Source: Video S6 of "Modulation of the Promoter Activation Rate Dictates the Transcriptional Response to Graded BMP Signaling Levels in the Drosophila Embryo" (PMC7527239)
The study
The authors film transcription live in early Drosophila embryos to ask how nuclei respond to different levels of BMP (Dpp) signalling, which is graded around the dorsal midline, and what enhancer and promoter sequences contribute.

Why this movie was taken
It shows a ush>hnt embryo, in which the core promoter of the endogenous hnt gene is replaced by that of ush. One allele carries 24 MS2 loops in the 5′ UTR; maternal MCP-GFP binds them, so a bright gray spot in a nucleus marks a site of nascent hnt transcription. Histone-RFP (red) marks nuclei. Left: red and gray merged; right: apparently the gray channel alone. Maximum intensity projection, 40× objective, dorsal view, nuclear cycle 14. Acquired every 20 s; whether every time point is in the file is not stated. No clock or scale bar is visible in the frames seen.

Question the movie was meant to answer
With the ush promoter in place, when and where do hnt transcription sites appear during nuclear cycle 14, and how bright are they?

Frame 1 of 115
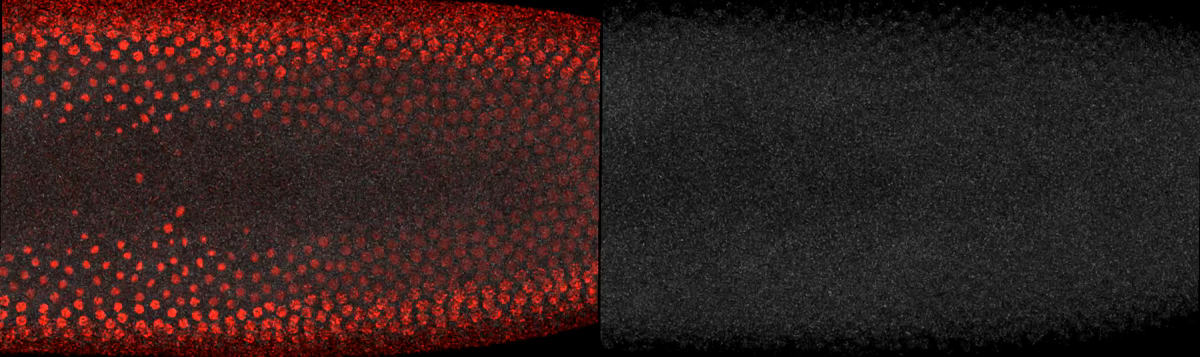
This is the dorsal surface of a fly embryo around the start of nuclear cycle 14, when a single layer of nuclei under the membrane is about to be enclosed by new cells. Dpp, the BMP ligand, is carried toward the dorsal midline, where its signal causes Mad to be phosphorylated and, with Medea, to activate targets such as hnt and ush. In normal embryos hnt needs high signalling and occupies a narrow midline stripe, whereas ush responds more broadly. Here the hnt enhancers remain but drive the ush core promoter, so the test is whether the promoter changes when nuclei switch on, which ones do, and how strongly each transcribes. Nascent transcripts carrying the MS2 loops would gather MCP-GFP into one spot per active nucleus.

At present the hnt allele is not detectably transcribing: MCP-GFP is diffuse, with no convincing nuclear spots. Histone-RFP shows small, compact nuclei toward one end and larger, fainter ones toward the other, probably because chromatin is decondensing in a wave after the thirteenth division, though depth may contribute. Nuclei are nearly absent along much of the midline, most likely because they lie outside the imaged slab, so silence there cannot yet be judged.

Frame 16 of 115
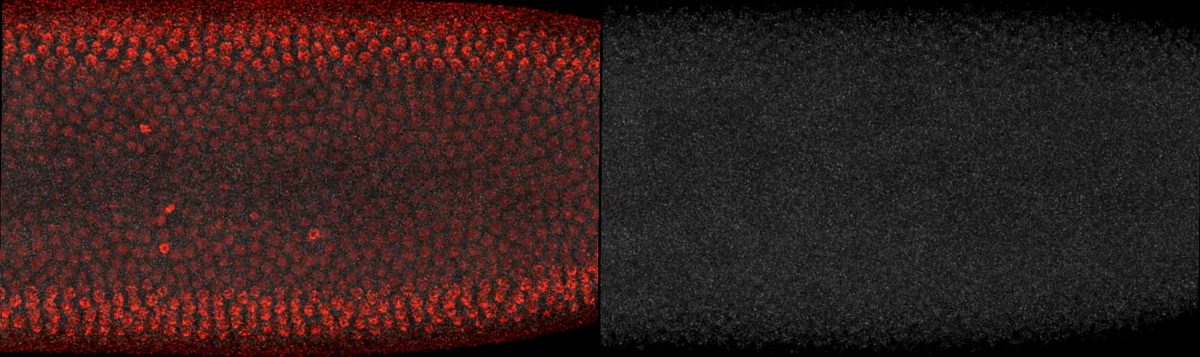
The nuclei have left mitosis and settled into cycle 14 interphase, but the hnt allele is still silent. Histone-RFP shows the compact nuclei swelling and dimming as the decondensation wave completes, mostly in the early part of this interval. The row nearest each flank now shows patchy, textured chromatin.

Nuclei also fill in toward the midline from both sides, supporting the earlier view that the gap was a matter of depth. Early nuclear elongation, extending nuclei inward into the slab, could contribute, as could slight settling of the embryo.

A few nuclei stay small and bright, some ring-shaped. They are probably nuclei dropping out of the surface layer, or yolk nuclei beneath it.

MCP-GFP remains diffuse even where nuclei are now visible, so swapping in the ush promoter has not produced detectable transcription immediately after mitosis. Probably Dpp signalling and pMad have not yet built up enough to activate the hnt enhancers, though very weak transcription could be missed.

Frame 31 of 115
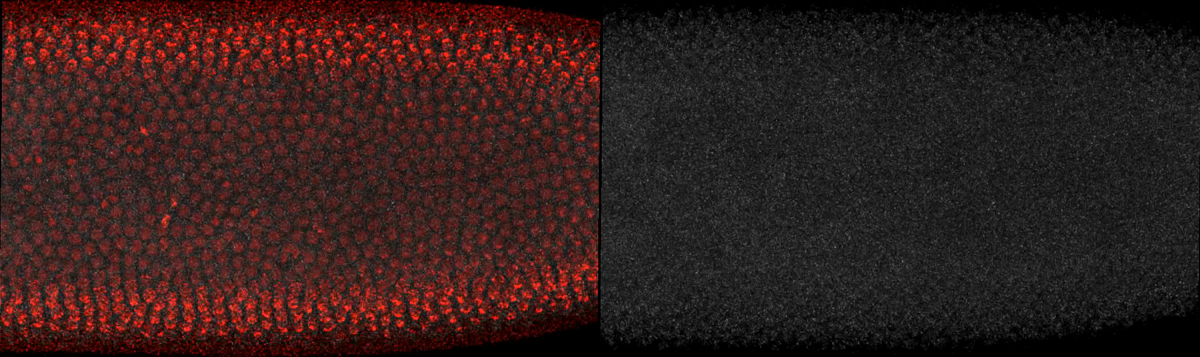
The hnt allele remains silent, and that silence now means more because the midline nuclei have come into view. Histone-RFP shows the gap closing gradually, leaving an almost continuous sheet across the dorsal surface. MCP-GFP is still diffuse there, with no recurring nuclear spots, so the ush promoter has not detectably switched on hnt even where Dpp signalling should become highest. In other work, BMP signalling starts broad and weak in early cycle 14 and sharpens into an intense midline peak 20–30 min later (PMC11381920), so activator supply is probably still limiting, though weak or brief transcription could be missed.

Flank nuclei, seen obliquely, look more drawn out and densely textured, consistent with nuclei elongating inward as cellularization begins. Nuclei are also known to move 5–8 µm inward across the whole surface at this stage (PMC1794437). Either movement would help bring midline nuclei into the imaged slab.

Most of the small bright nuclei persist almost in place and become smaller or more drawn out. The ring-shaped one fades within about 4 min, while several new compact ones come into view near the midline. They could be nuclei that have left the surface layer or yolk nuclei beneath it.

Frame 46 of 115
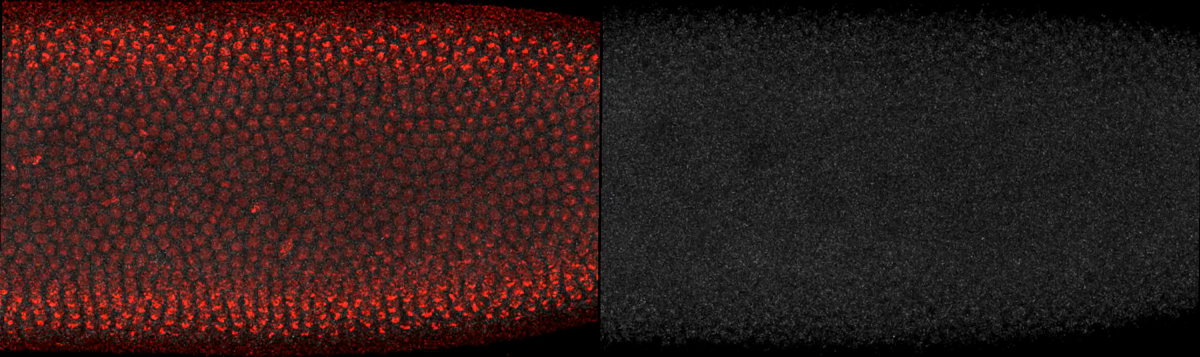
The hnt allele is still silent across the dorsal surface. MCP-GFP specks do not persist in particular nuclei, at the midline or beside it. If every 20 s time point is present, about 15 min have passed since the first frame. Swapping in the ush promoter has therefore not made the locus detectably active in early cycle 14, probably because pMad and other activators at the hnt enhancers remain limiting.

Meanwhile the nuclei continue to mature. Histone-RFP gradually gathers into fewer, stronger patches in flank nuclei, and small bright foci become clearer in some nuclei nearer the midline. This probably reflects heterochromatin condensing and clustering at the apical side, as known for this cycle, although a shift in imaging depth could sharpen it too. The sheet is not quite still: nuclei toward the tapering, probably posterior, end shift about a third of a nuclear spacing toward mid-trunk. Such flow along the surface before gastrulation is known from other embryos (PMC1794437).

The older bright bodies shrink and fade while irregular, elongated ones appear at new positions. Yolk nuclei moving beneath the surface layer are at least as likely as nuclei that dropped from it.

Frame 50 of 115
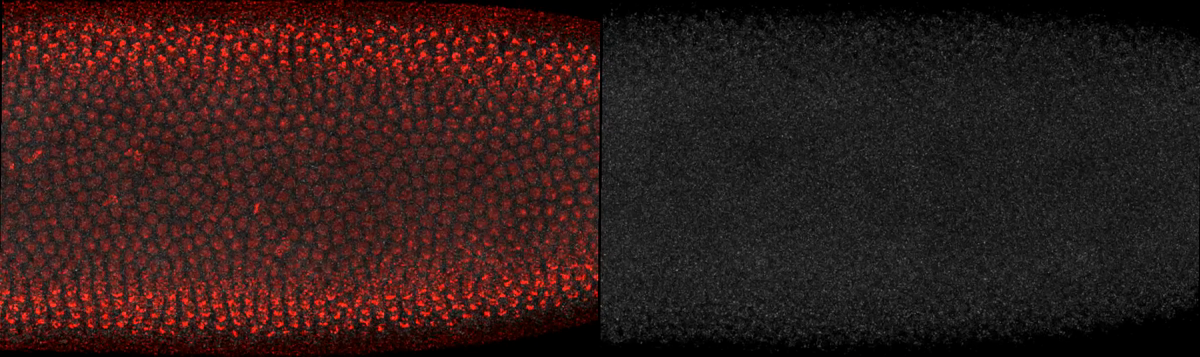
The hnt allele is still silent across the dorsal surface, about 16 min after the first frame if every time point is present. MCP-GFP specks change from one time point to the next without staying in particular nuclei, at the midline or on the flanks. These 80 s or so therefore extend the delay without showing its cause: limiting pMad remains the likely explanation, but silence alone cannot separate that from an enhancer or promoter not yet ready to fire.

The nuclei hold their positions and spacing, as expected in interphase. Histone-RFP stays concentrated in bright patches in flank nuclei, and small foci remain visible in some nuclei closer to the midline, so the clustered chromatin, probably heterochromatin, is a stable feature rather than flicker. Several of the irregular bright bodies also stay almost in place while one fades, so they are not moving quickly; this does not settle whether they are yolk nuclei or nuclei leaving the surface layer.

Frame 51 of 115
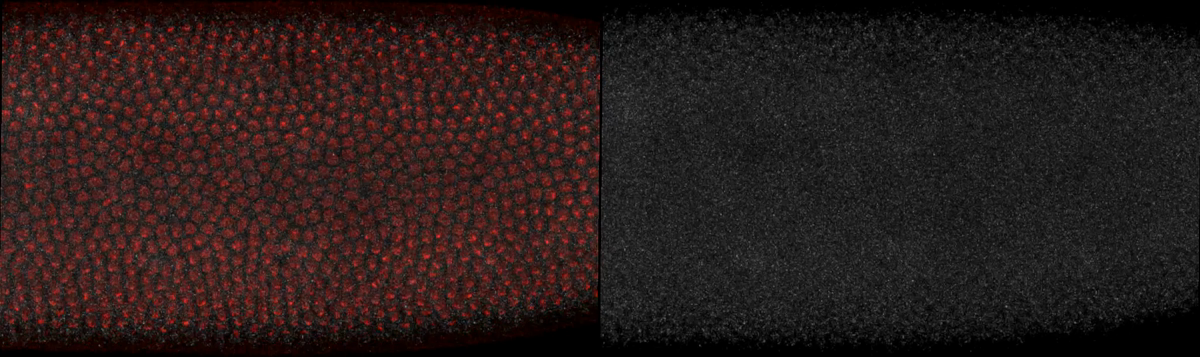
The hnt allele stays silent through this step: MCP-GFP shows no distinct spot in midline or flank nuclei, so the ush promoter still has not produced detectable transcription.

The nuclei themselves almost certainly did not change. Histone-RFP in the flanks falls by half within 20 s and its coarse, bright patches give way to one small focus or cap per nucleus, yet nuclei closer to the midline keep nearly the same brightness and foci. All nuclei hold their positions, and MCP-GFP keeps the same level and texture from midline to flank. A refocus of the whole stack or a reorganization of chromatin would not act on one marker and mainly on the flanks. Most likely the histone projection lost its deepest part, leaving the apical foci where heterochromatin clusters in this cycle. Much of the earlier difference in chromatin texture between flank and midline was therefore depth, not faster flank maturation.

The irregular bright bodies vanish or dim in the same step while the surface nuclei remain, so they lie beneath the layer, probably as yolk nuclei. Because MCP-GFP is unaffected, its silence can be compared across the step.

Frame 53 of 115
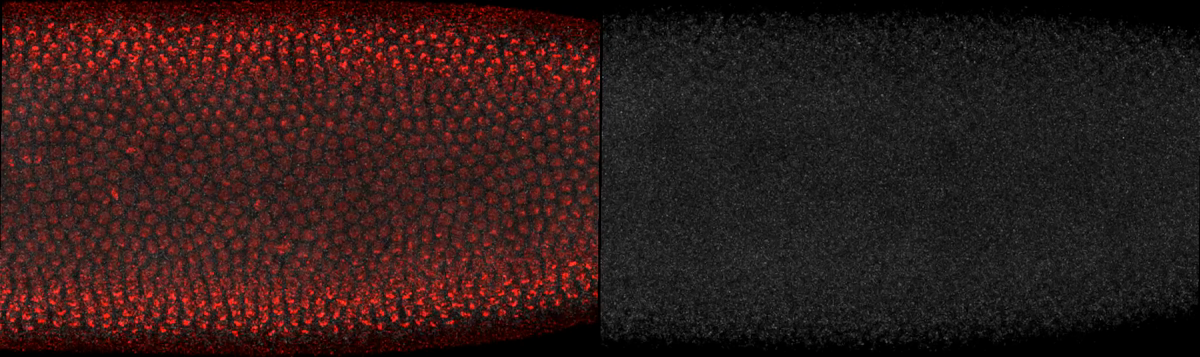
The hnt allele remains silent: MCP-GFP is diffuse, with no spot held in a midline or flank nucleus, so the ush promoter still gives no detectable transcription about 17 min after the first frame, if every time point is present.

The nuclei themselves did not visibly change over these 40 s. They keep the same texture for one step, then Histone-RFP abruptly doubles in the flanks and returns to coarse, bright patches, while nuclei closer to the midline keep nearly the same brightness and foci. MCP-GFP again does not shift in level or texture, so the histone projection most likely regained its deeper part rather than the microscope refocusing. Condensing chromatin could not reproduce the earlier pattern so exactly in 20 s.

Some of the irregular bright bodies return, at least two of them close to where they lay about a minute before. They had therefore stayed in place and simply gone unseen, which strengthens the case that they lie beneath the surface nuclei, probably as yolk nuclei.

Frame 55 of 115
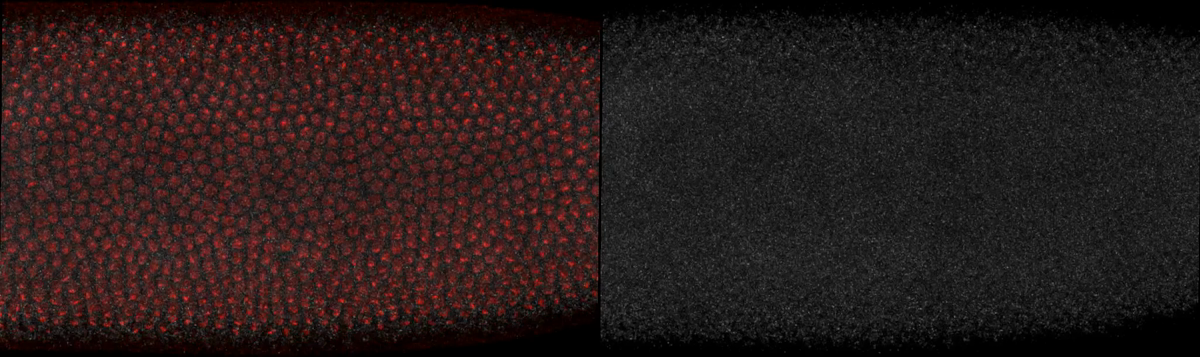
The hnt allele is still silent about 18 min after the first frame, if every time point is present. MCP-GFP shows no spot that stays with a midline or flank nucleus, so the ush promoter has yet to give detectable transcription.

The nuclei hold their regular spacing and chromatin texture for one step. Histone-RFP then halves in the flanks within 20 s, leaving small foci or caps as it did four time points earlier, while midline nuclei and MCP-GFP hardly change. Chromatin would not plausibly condense and relax repeatedly in such synchrony, so this again points to the histone projection losing its deeper part. The irregular bright bodies fade almost completely in the same step, in keeping with yolk nuclei lying deeper.

The repeat means that flank Histone-RFP intensity across these jumps cannot be read as nuclear maturation. The record of hnt silence is not interrupted, because MCP-GFP is the same on both sides of each jump.

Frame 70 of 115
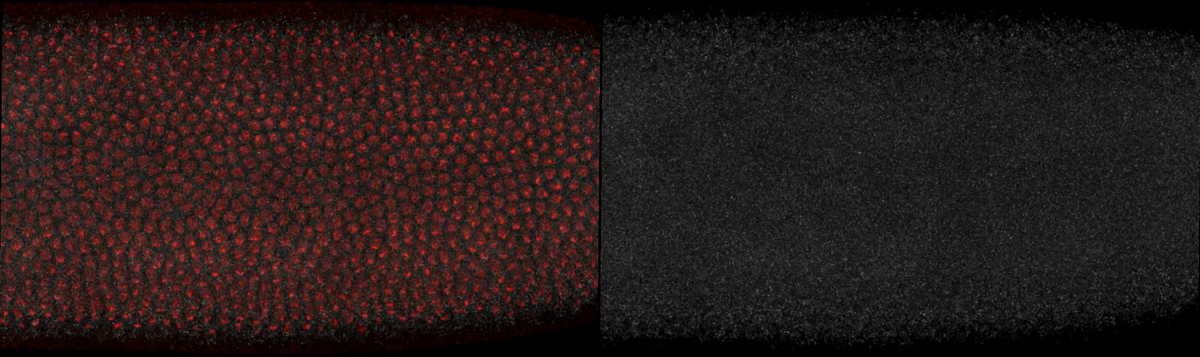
The hnt allele is still almost silent about 23 min after the first frame, if every time point is present. MCP-GFP remains grainy and diffuse through most of this stretch. In the last few time points it flickers just above the grain near the tapering, probably posterior, end, and one mid-trunk nucleus shows a faint spot in the final one. None has yet lasted long enough to be called active. The ush promoter is evidently not enough to make hnt fire early. In other work the intense midline peak of BMP signalling forms 20–30 min after early cycle 14 (PMC11381920), so activator supply may only now be reaching the level hnt needs, but pMad is not measured here.

The nuclei keep nearly the same neighbours, as expected in a non-dividing layer being enclosed by membrane, and crowd together very slightly. Histone-RFP foci strengthen by about a third in nuclei closer to the midline and toward the posterior, while caps nearer the flanks, already clear, change little. That could be continued apical clustering of heterochromatin, but a slow change in nuclear depth would look similar. The irregular bright bodies stay absent, consistent with their lying deeper than this histone view reaches.

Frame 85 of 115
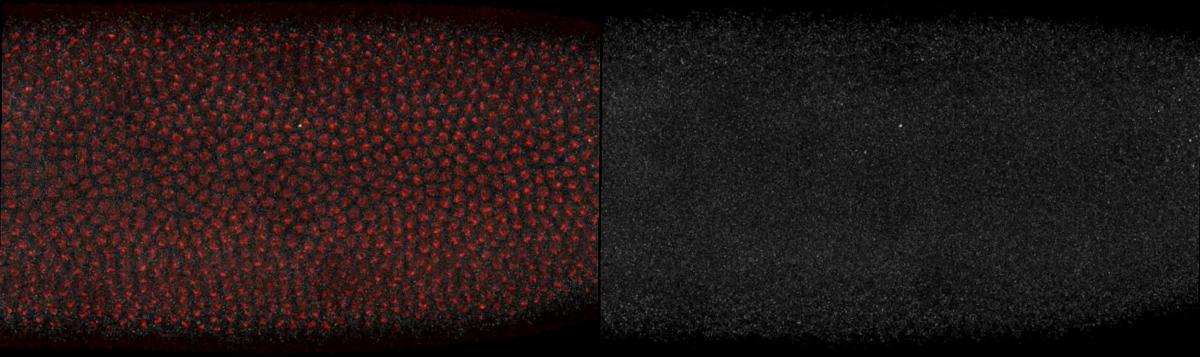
The hnt allele has begun to fire, in only a few nuclei. Starting about 23–24 min after the first frame, if every time point is present, MCP-GFP gathers into spots that stay with the same nuclei. The first bright one is near the tapering, probably posterior, end, and a weak one in mid-trunk holds on from almost the same moment. A second mid-trunk nucleus starts about 2 min later; it is faint at first and becomes the brightest there over roughly 2 min, as expected when successive polymerases load onto the gene. Because the loops are in the 5′ UTR, they are transcribed soon after initiation, so the long silence mostly reflects late initiation rather than slow elongation.

These active nuclei lie in a narrow band slightly to one side of the imaged surface's centre, probably the true dorsal midline in a slightly rolled embryo. That fits the ush promoter still needing high Dpp input through the hnt enhancers. Most neighbours remain silent, suggesting that activator levels are near threshold and that each nucleus fires by chance. Nuclear spacing and Histone-RFP foci change little.

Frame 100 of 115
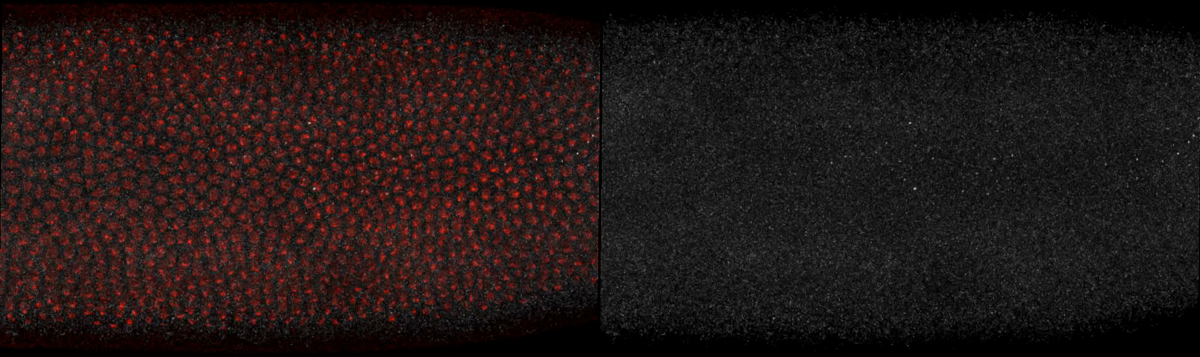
More nuclei are now firing hnt, but activation remains sparse and uneven about 33 min after the first frame, if every time point is present. Detectable sites rise from about 5 to 25 at a time, first in additional mid-trunk nuclei and then along the anterior–posterior axis, mostly within a band a few nuclei wide that includes the first active sites. That strengthens the view that this band is the true dorsal midline and that the ush promoter has not freed hnt from its need for high Dpp signalling.

Output also fluctuates in single nuclei. The first bright mid-trunk spot falls to less than half within about 2 min, then recovers to nearly its former level about 2 min later. Its weaker neighbour brightens to a peak, drops below detection and faintly returns, while another nucleus nearer the centre becomes the brightest by the end. Recovery at the same place in the same nucleus favours bursts of polymerase loading, although small depth shifts could also dim a spot. Most midline neighbours still show no detectable transcription, consistent with infrequent initiation near an activation threshold. Mid-trunk nuclei move about half a nuclear spacing toward the posterior, but keep their neighbours, so sites can be followed.

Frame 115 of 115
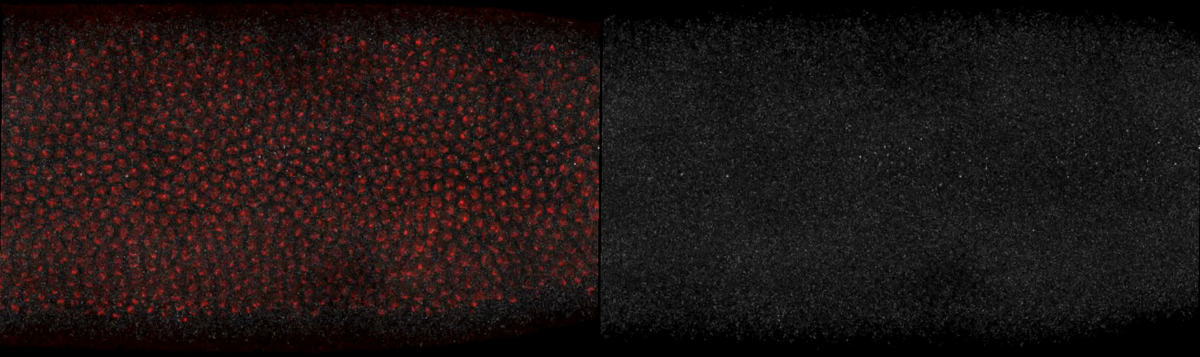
The ush promoter supports hnt transcription in a loose mid-trunk cluster of midline nuclei, but each site is mostly weak and intermittent. Detectable MCP-GFP sites reach about 33 early in this interval, then settle near 22: the mid-trunk group holds at about 20, while sites toward the posterior drop from about nine to three. A few spots extend farther anterior along the same narrow band. Nuclei on the flanks show no lasting spots, so hnt still appears to depend on high Dpp signalling.

Single sites rise and fall within minutes. The brightest nucleus at the start dims for good within about 2–3 min. Two close neighbours then become the brightest, hold for roughly 2 min and weaken by the end; one is the early weak mid-trunk nucleus, firing again after dropping below detection. This fits bursts of polymerase loading that are not synchronized between nuclei. MCP-GFP background in the cluster stays steady while these spots weaken, so general dimming does not explain the final drop, though a small depth shift could contribute.

Posterior nuclei move about one nuclear spacing toward mid-trunk, so the nuclei crowd together there. In other embryos nuclei flow from both poles toward the middle before gastrulation, most strongly on the dorsal side (PMC1794437).

By the end, about 38 min after the first frame if every time point is present, hnt output is late, midline-restricted and patchy. Whether the promoter lowered it requires the normal hnt allele for comparison.

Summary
In the early fly embryo, Dpp carried toward the dorsal midline produces pMad, which acts with Medea through enhancers to switch on targets such as hnt. Here the hnt enhancers act through the ush core promoter, and MCP-GFP marks nascent transcripts. Times assume every 20 s time point is present.

At 0 min, nuclei were leaving the thirteenth division, and Histone-RFP showed chromatin decondensing progressively along the embryo. By 10 min, midline nuclei had come into view; hnt was silent. Near-silence lasted to about 23 min across a non-dividing sheet, while histone-rich foci became visible. Abrupt histone changes at about 17–18 min were probably changes in how deeply that marker was projected; MCP-GFP did not change with them.

At 23–24 min, a few nuclei in a narrow band, probably the true midline, began firing, near the probable posterior end and in mid-trunk. More joined by 33 min, and a loose mid-trunk cluster was active to 38 min, with individual sites rising, falling and sometimes firing again. Meanwhile nuclei crowded toward mid-trunk, as known before gastrulation (PMC1794437). Slowly accumulating pMad, read probabilistically near threshold, would explain the firing pattern, but pMad was not measured.

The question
With the ush promoter, hnt transcription sites became detectable about 23–24 min after the first frame, which is close to the start of cycle 14. They occupied a band a few nuclei wide along the probable dorsal midline; flank nuclei showed no lasting spots. Sites rose to about 33 at once near 34 min, then settled near 22. Most were weak and intermittent, with a few briefly brighter, and many midline nuclei stayed undetectable.

The movie answers timing and place fairly clearly, but brightness only partly, because spots are near background and recording may stop before peak output. Frames 1–70 are essentially silent, 71–85 show onset, and 86–115 recruitment and fluctuation. In the study's film of the unmodified hnt allele, posterior spots also come first, at about 20 min if sampled alike, and mid-trunk sites are also sparse until about 30 min. Lateness and patchiness alone are therefore not evidence of a promoter effect. Mid-trunk sites later became roughly twice as many there, but field and display differ, so one film of each cannot settle the promoter's effect.

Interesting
1. Neighbouring midline nuclei fire asynchronously, and single nuclei fire more than once. Two followed mid-trunk sites dimmed and then recovered at the same place, one after dropping below detection for about 1 min, suggesting bursts of polymerase loading despite probably similar Dpp input. Confidence is moderate, because depth changes can dim spots. Tracking sites in full z-stacks, with differently tagged alleles in one nucleus, would separate locus-specific bursting from shared activator fluctuations.

2. Chromatin decondenses from one end of the imaged region toward the other after mitosis, and the end that decondensed first also had the first bright site. Those nuclei may have more time to prepare hnt for transcription, though posterior position alone could explain it. The wave is likely, but its effect on hnt is a guess. Timing each nucleus from its own anaphase and comparing onset among midline nuclei would test this.

3. Irregular histone-bright bodies vanish when the histone view loses its deep signal, and at least two come back in almost the same places, while surface nuclei remain throughout. This suggests yolk nuclei below the layer; fallen surface nuclei are possible. Confidence is moderate. Deeper stacks starting before the thirteenth division, with a membrane marker, would trace their origin.

